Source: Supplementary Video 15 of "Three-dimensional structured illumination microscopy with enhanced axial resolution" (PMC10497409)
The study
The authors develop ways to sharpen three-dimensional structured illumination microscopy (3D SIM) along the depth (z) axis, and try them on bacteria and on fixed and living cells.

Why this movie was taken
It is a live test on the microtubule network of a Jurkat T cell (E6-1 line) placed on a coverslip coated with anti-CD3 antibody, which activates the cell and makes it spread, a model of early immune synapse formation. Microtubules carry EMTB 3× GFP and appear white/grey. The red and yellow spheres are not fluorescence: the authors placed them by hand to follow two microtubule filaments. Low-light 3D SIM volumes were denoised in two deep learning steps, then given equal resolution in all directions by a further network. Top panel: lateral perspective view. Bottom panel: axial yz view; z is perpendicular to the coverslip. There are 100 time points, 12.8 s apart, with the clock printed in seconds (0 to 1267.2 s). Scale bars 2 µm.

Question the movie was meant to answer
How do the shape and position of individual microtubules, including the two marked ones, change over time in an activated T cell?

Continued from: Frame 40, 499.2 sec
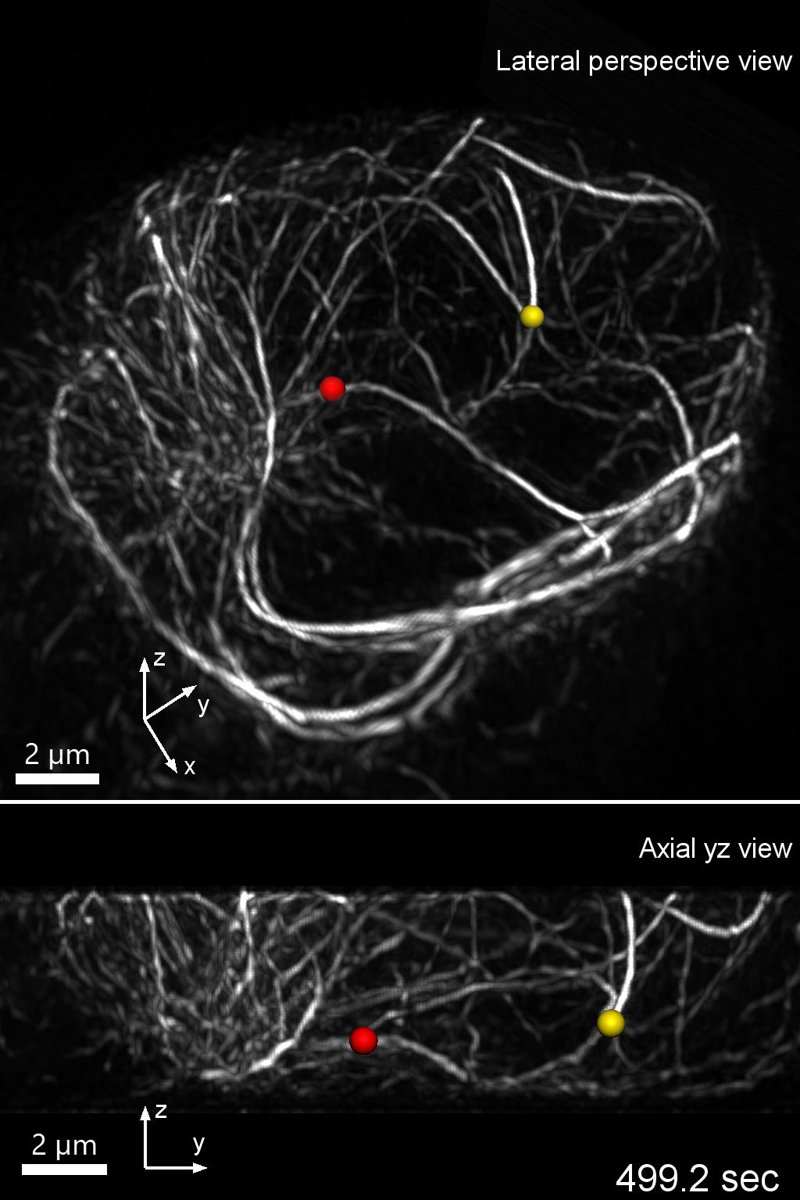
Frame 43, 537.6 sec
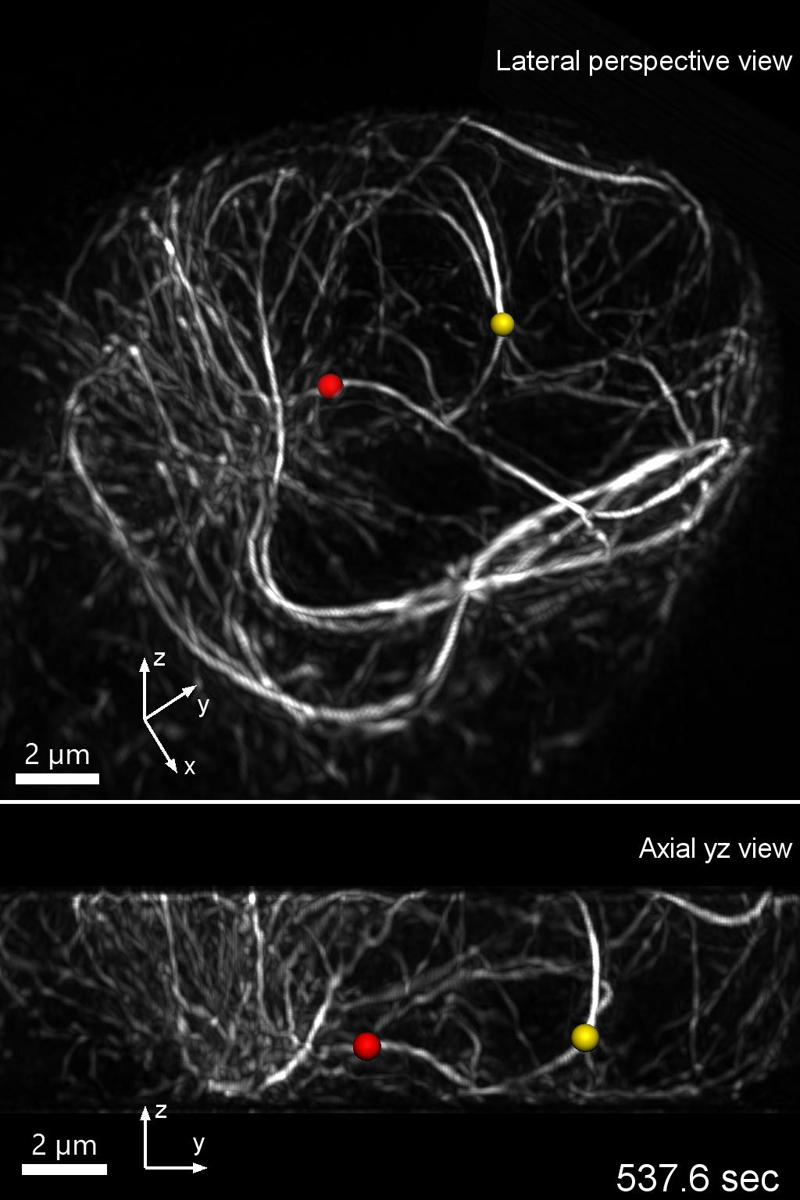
The T cell keeps contracting along its contact, and the strain now gathers in one fold. The junction-side arc retreats roughly another 0.5 µm, and the marked positions come about 0.7 µm closer along y, mainly because the yellow one moves inward. That marker also sinks about 0.3 µm, against little more than 0.1 µm for the red one, so this is still not simple drift.

The outer bundle's S sharpens until its steep limb appears to meet the inner loop at a bright crossing. Beyond it, strands bow apart into a lens shape, as expected when stiff filaments are shortened end to end while pinned at both ends, although projection may exaggerate the contact.

Above the yellow marker, two diverging strands curve and draw close together, fitting rebundling. Below it, the filament smooths and by 525 s appears to join the red-marked bundle, probably by being pushed against it. Meanwhile, the curved piece beyond the yellow marker loses its lower end, by depolymerisation or displacement.

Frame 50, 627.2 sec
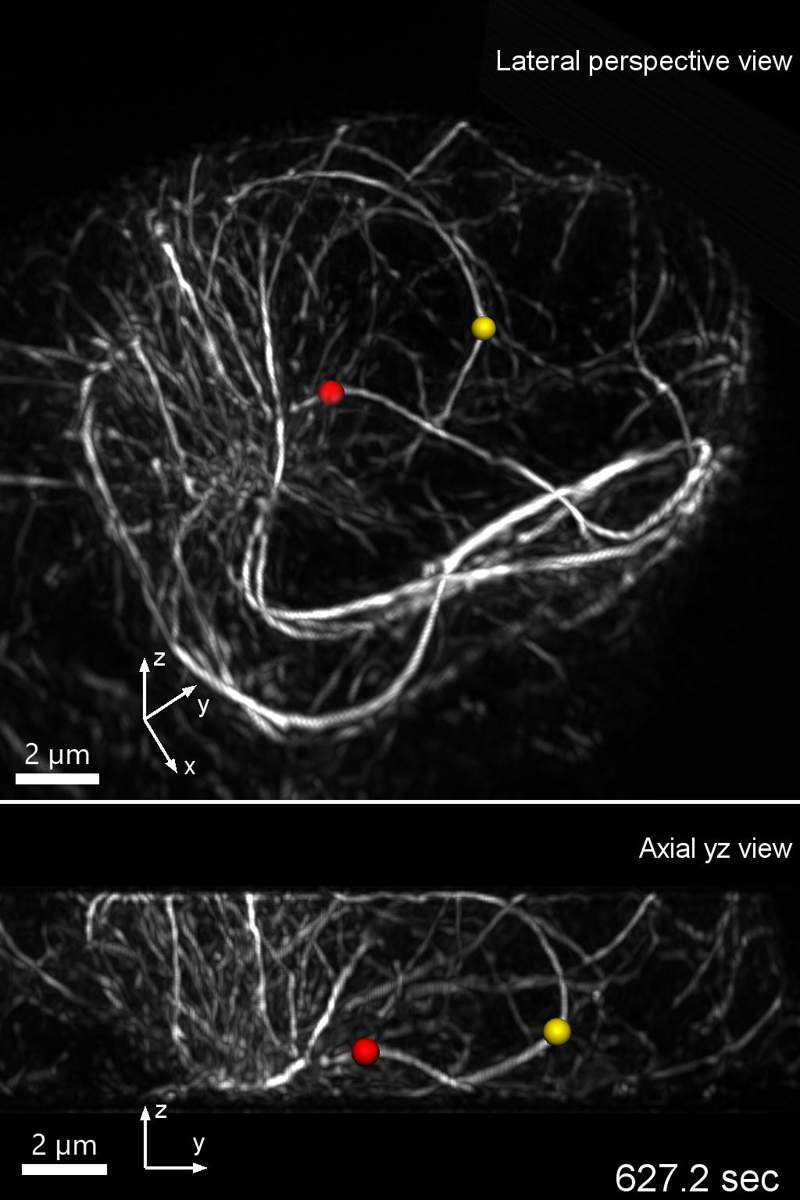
The T cell goes on contracting along its contact, now at the far end of the basket too. The hairpin tip of the inner loop moves inward by roughly 0.5 µm, so it was not fixed, as my "pinned at both ends" suggested. The red-marked bundle's end bends more deeply around this turn, while fine strands within the lens thin out, fitting compression with rebundling or filament loss.

The yellow-marked position moves another 0.65 µm toward the red one, with only about 0.15 µm of vertical change in opposite directions. Above it, the steep bundle bows over, and from about 601 s a long arch runs across the cell's upper interior, probably because buckling brings its upper part down into the imaged volume. By 627 s the arch's far end lies along a filament that rises from the fan on the organising-centre side. The authors' companion tracing of this cell (Supplementary Video 13) reads this as the two filaments merging over the nucleus, after being well apart at 512 s; zippering would explain it. Below the marker, the curved link straightens and still meets the red-marked bundle in both views, strengthening the case for real contact.

The sagging strand near the volume's upper limit kinks at 563 s and is mostly gone by 589 s, through depolymerisation, breakage or leaving the volume.

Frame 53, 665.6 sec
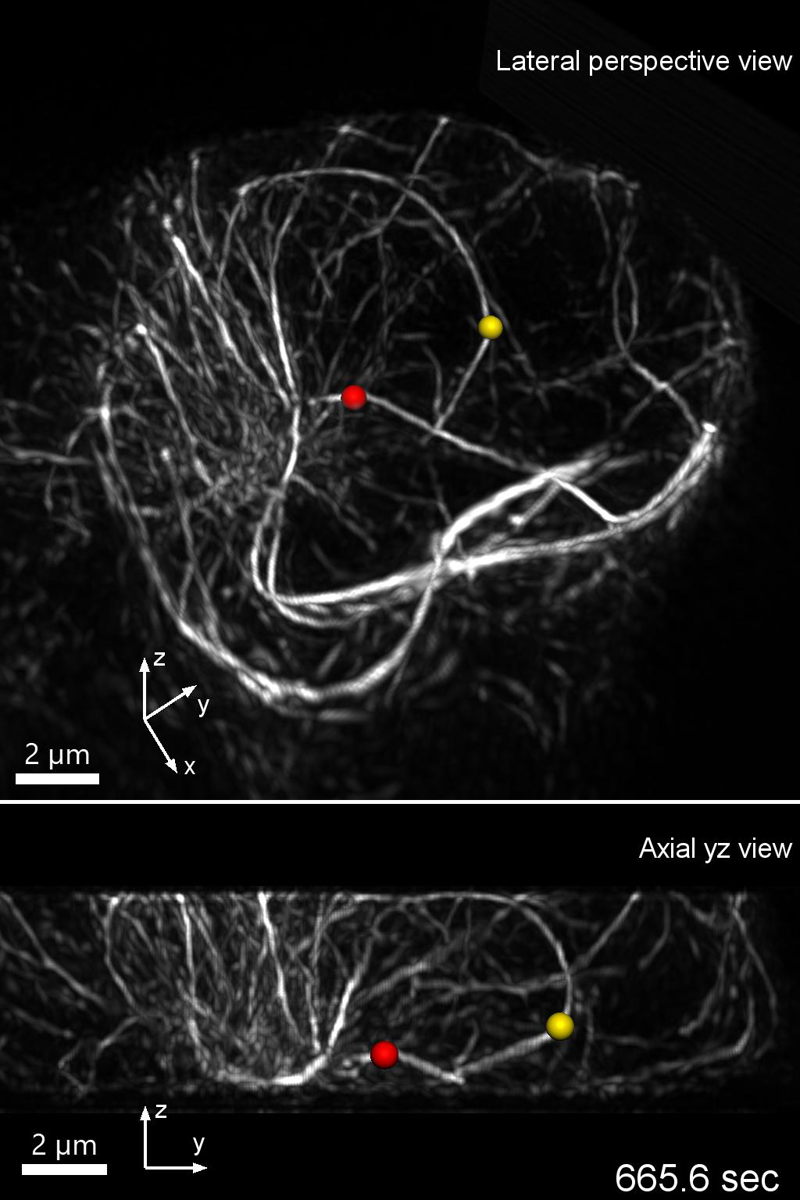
The T cell's contraction continues from the junction side, and one of its most strained loops opens. At 627 s the inner loop's upper limb ran continuously to its hairpin tip; by 640 s a gap separates them, and the limb then ends well short, leaving a blunt tip on the other limb. Breakage or severing at the tight turn, followed by shortening, is plausible, though unbundling could also leave ends too dim to see. The red-marked bundle's end meanwhile changes from a rounded bend into a sharp kink.

The outer arc draws inward by about 0.4–0.7 µm and frays into several strands, consistent with continued compression and loss of crosslinking. The red marker moves about 0.45 µm toward the yellow one, which hardly moves along y; this reverses their roles, as the junction side now advances. The red marker's brief rise of about 0.2 µm reverses by 665 s. The yellow-side link keeps its contact with the red-marked bundle at a sharper V, and the arch above brightens, probably by rebundling or descent.

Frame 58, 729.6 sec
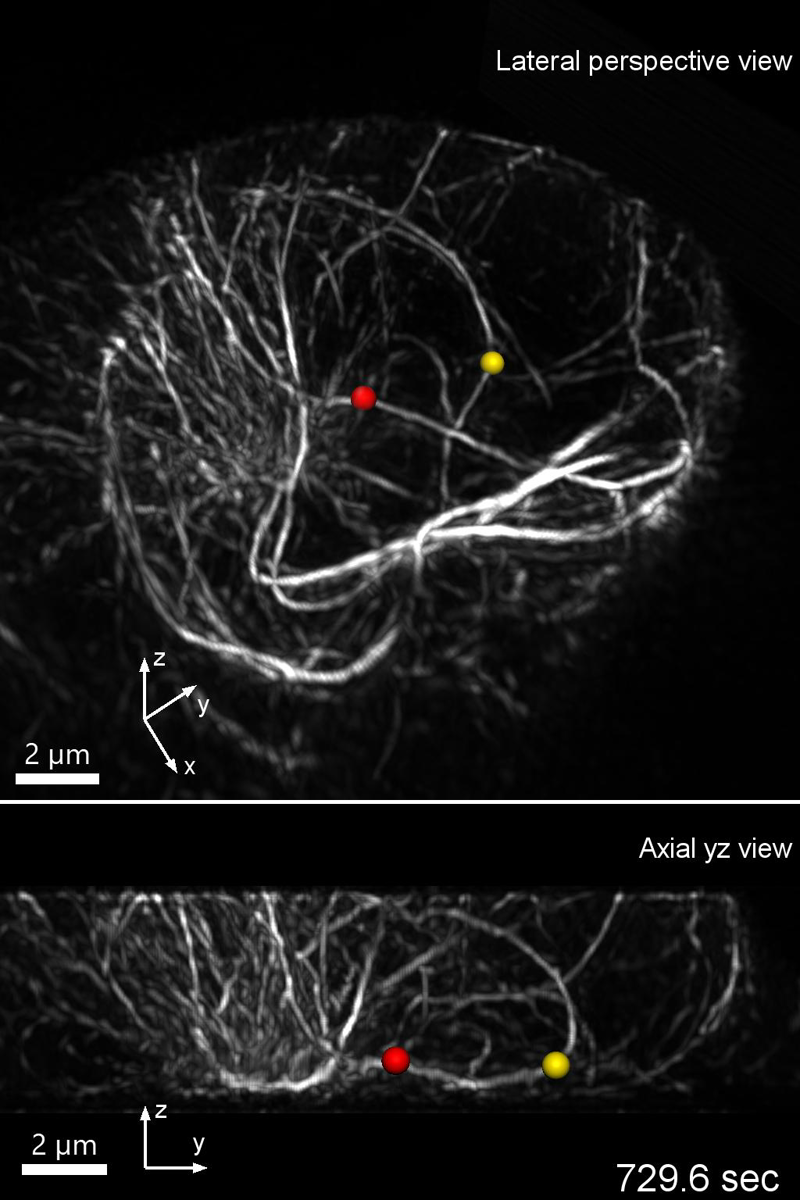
The T cell's compressed outer bundle opens at its most strained bend. Its steep limb stays continuous while the outer arc creeps inward, thins at 717 s, and by 730 s has lost its bright signal over about 1 µm, leaving a short stub at the bright crossing and a tapered end on the arc. Dim strands still bridge the gap, so this is loss of most of the bundle rather than a clean break. Severing at the bend followed by shortening could do it, as could rapid unbundling. The kink at the red-marked bundle's far end also softens, consistent with strain release.

On the yellow side, the cell draws its filament onto the contact. That marker sinks about 0.9 µm in 64 s, against roughly 0.1 µm for the red one, so the V-shaped link now lies nearly flat. This local descent fits dynein pulling or buckling pressure better than z drift. The arch above sags, splits and dims, and by about 691 s its far end has drawn away from the fan-side filament it had met, so that merger was reversible. From about 704 s, a fine hooked filament curves down to the link's meeting point with the red-marked bundle, by growth or movement.

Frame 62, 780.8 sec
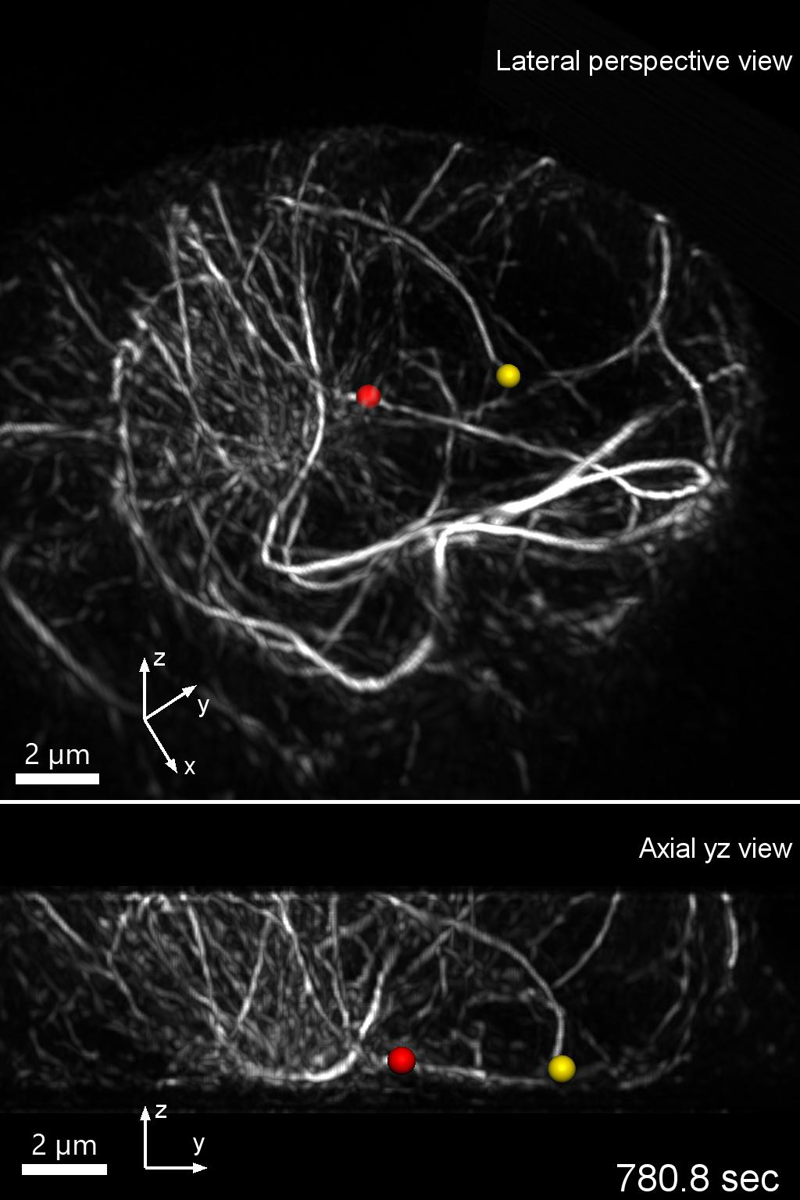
The T cell loses the link between its two marked filaments. The yellow-side link thins from 742 s, is fragmentary by 755 s and is almost gone by 781 s. Meanwhile the steep filament above it still reaches the yellow marker near the contact, so depolymerisation, severing or unbundling is more likely than the whole filament being pulled away. The fine hooked filament grows or slides into a broad arch by 755–768 s, then its crown collapses into a kink; its lower end bends to meet the inner bundle.

The outer bundle complicates my breakage reading. Its stub brightens and lengthens, and the arc's end turns up toward it at a sharp bend, so the gap narrows. A fully freed stiff end should relax, so thin connections may remain, or new growth may be bridging the gap.

The junction moves about 0.5 µm toward the red marker, which moves only about 0.15 µm, so compression from that side continues. At the far end, strands form a rounded hairpin. Both markers stay near their earlier heights, so descent has nearly stopped.

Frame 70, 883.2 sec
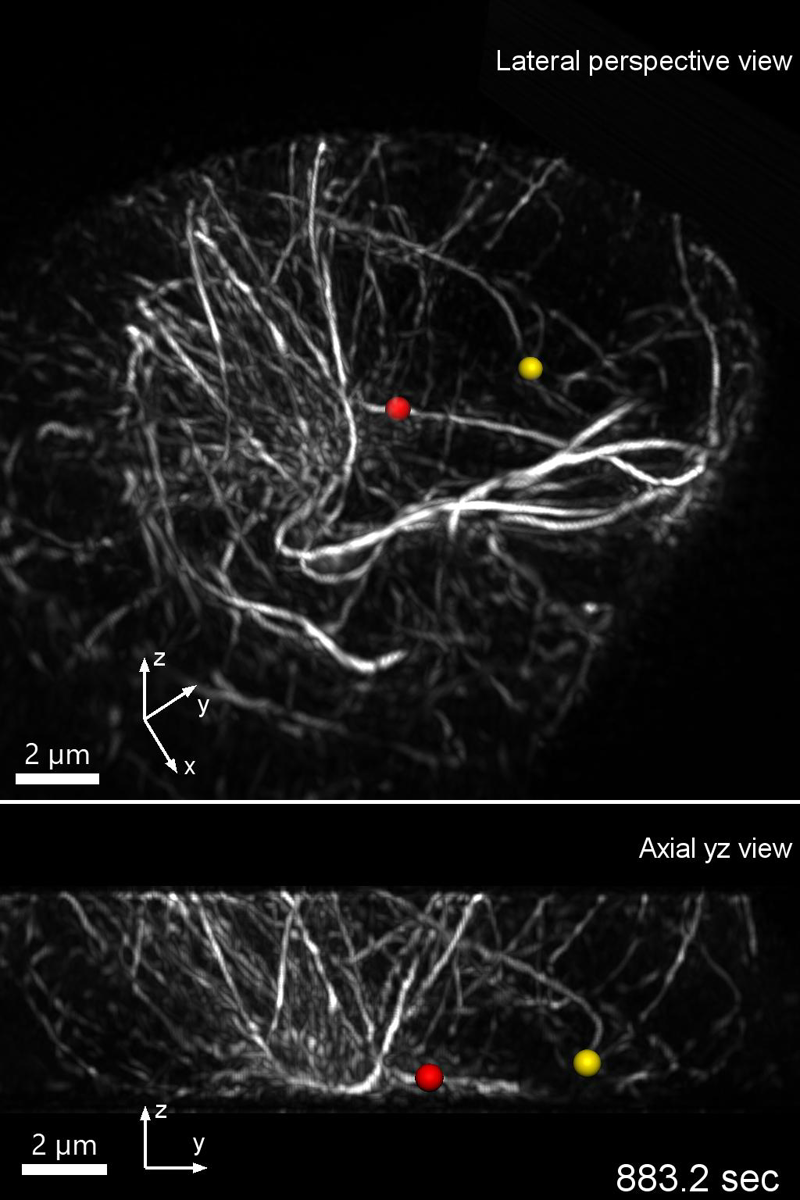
The T cell rejoins its compressed outer bundle, then loses the connection again. The gap closes by 794 s and the bundle stays continuous to 819 s, because dim connections brightened again or growth and sliding bridged the gap. It thins by 832 s and reopens by 845 s. This time the arc's upturned end shortens and flattens by 883 s while the stub shrinks, consistent with severing or depolymerisation followed by release of bending strain.

The yellow-marked filament itself does not clearly converge on the red one. From 819 to 858 s the yellow marker sits about 1 µm inward of the visible lower end of its arch, and it rejoins that end in a single 1 µm step by 870 s, so the marker's approach and rebound are largely placement. The arch's lower end instead drifts outward by roughly 0.8 µm and dims, probably losing bundle partners. The red-marked bundle sinks about 0.4 µm.

Beside the red marker, a steep bundle straightens and the fan meets it near the contact. In the companion view the organising centre sinks about 0.65 µm, reaching the level of the lowest strands, and moves about 0.75 µm toward the red marker, consistent with docking under local pulling.

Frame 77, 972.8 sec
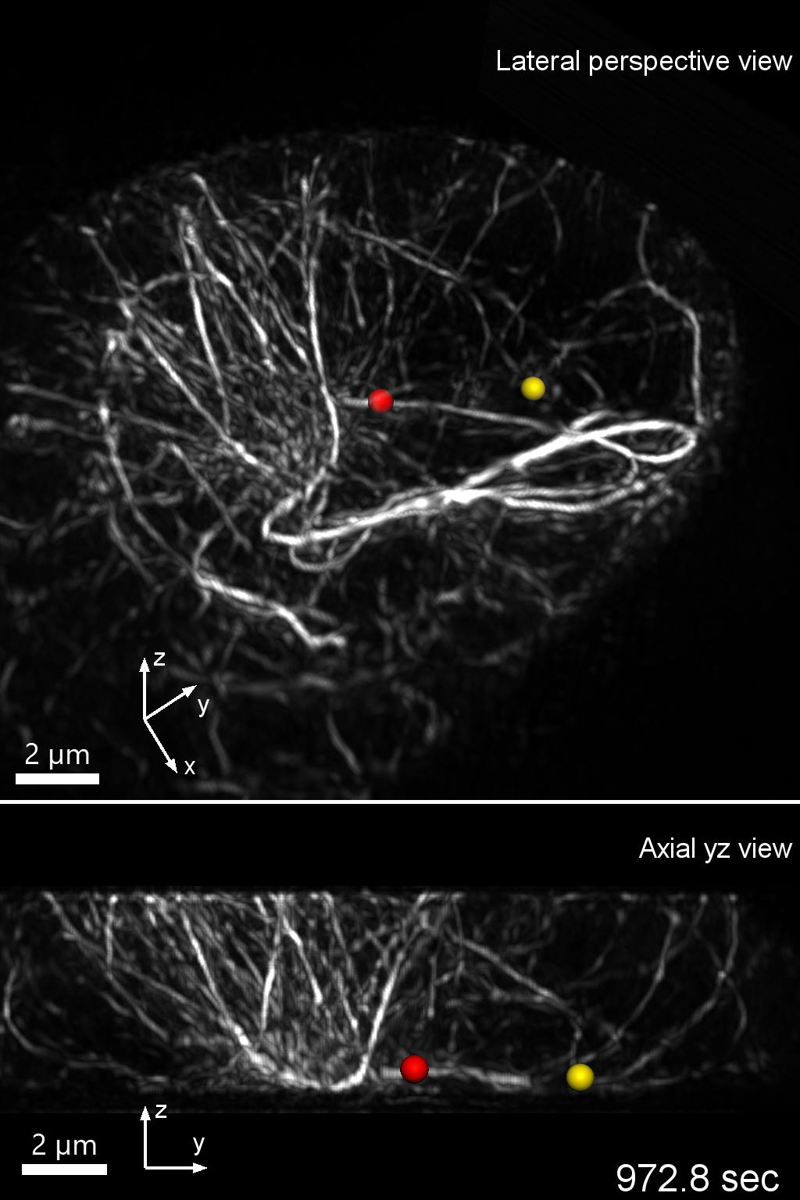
The T cell does not rejoin its broken outer bundle this time. The arc's free end shortens by about 1 µm and ends in a small kink, while the stub at the bright crossing persists to 947 s, fades by 960 s and is gone by 973 s. Loss from both sides favours depolymerisation after severing, though movement into the neighbouring bundle could hide the stub.

The inner bundle tightens instead. Its strands pack closer together, and late on its kinked far turn rounds into a teardrop, consistent with rebundling and relief of bending strain.

The organising centre, followed in the companion view, lifts about 0.6 µm off the contact-level strands by 896 s and then stays near that height, so it does not hold its deepest position. The yellow-marked position sinks about 0.35 µm as the red rises about 0.2 µm, so simple drift is unlikely. The yellow filament's arch dims and becomes angular just above the marker, as expected if its lower part is pulled or pressed onto the contact. The markers converge by about 0.35 µm until 947 s, then separate slightly beyond their starting distance; changes this small may be marker placement.

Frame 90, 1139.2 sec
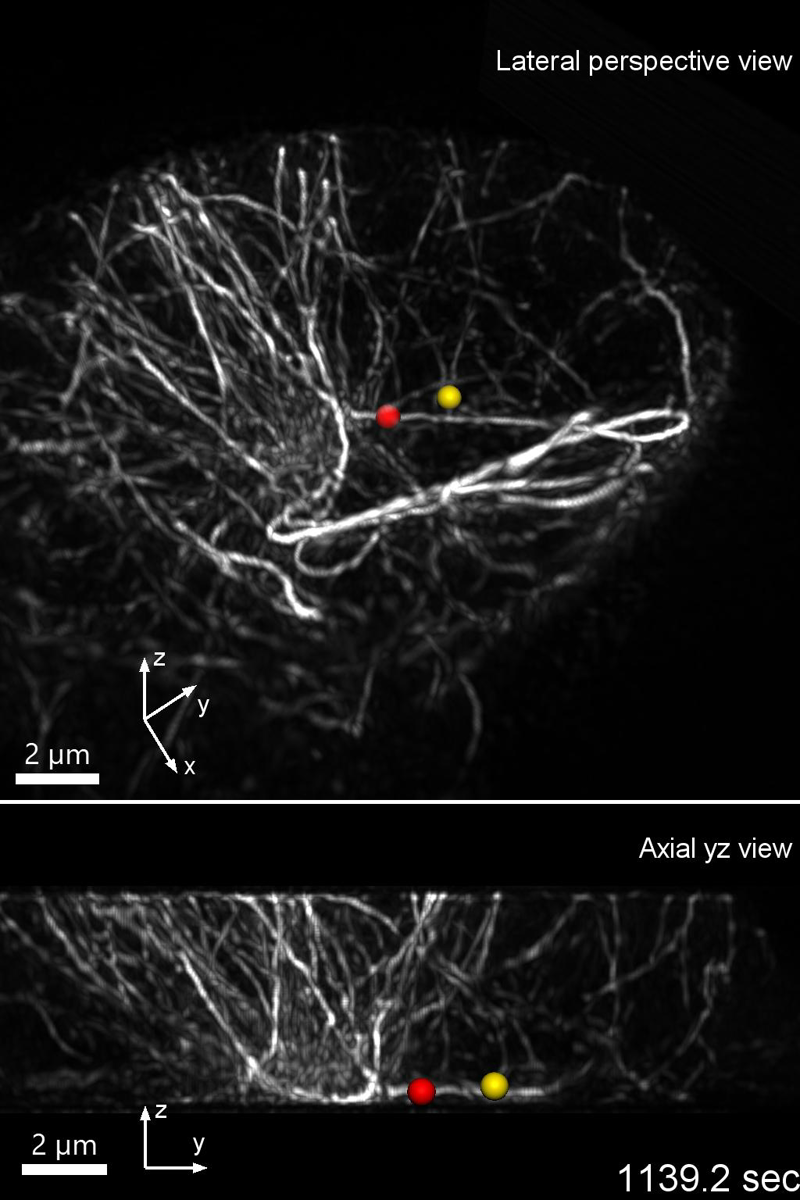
The yellow-marked position closes on the red one and stays near it. Their separation along y falls from about 3.9 to 1.5 µm by 1088 s, almost entirely through inward movement of the yellow marker, then widens slightly. The filament's surviving upper stretch, traced in the companion movie, also shifts inward by nearly 2 µm over this time, so the inward direction is real, although the marker's link to it becomes faint. The first 50 s are fastest, near 35 nm/s for the marker and about 20 nm/s for the traced stretch. Both are below the mean of about 88 nm/s reported for centripetal actin flow in Jurkat synapses (PMC2912367), so flow with slip, or dynein pulling, could supply the movement. The yellow filament's high arch fades as this happens, leaving thin, steep strands above the marker, so filament loss or unbundling probably accompanies it.

The yellow marker travels close to the red-marked strand, which becomes straighter and brighter, perhaps by gaining partners. After 1113 s the red position sinks about 0.3 µm while yellow rises slightly, so z drift alone is unlikely. Beside red, the steep bundle kinks and its top splays, fitting compression toward the contact.

The inner bundle's far turn narrows into a hairpin, so its earlier relaxation was temporary. The broken outer arc persists, its free end bending more sharply late on.

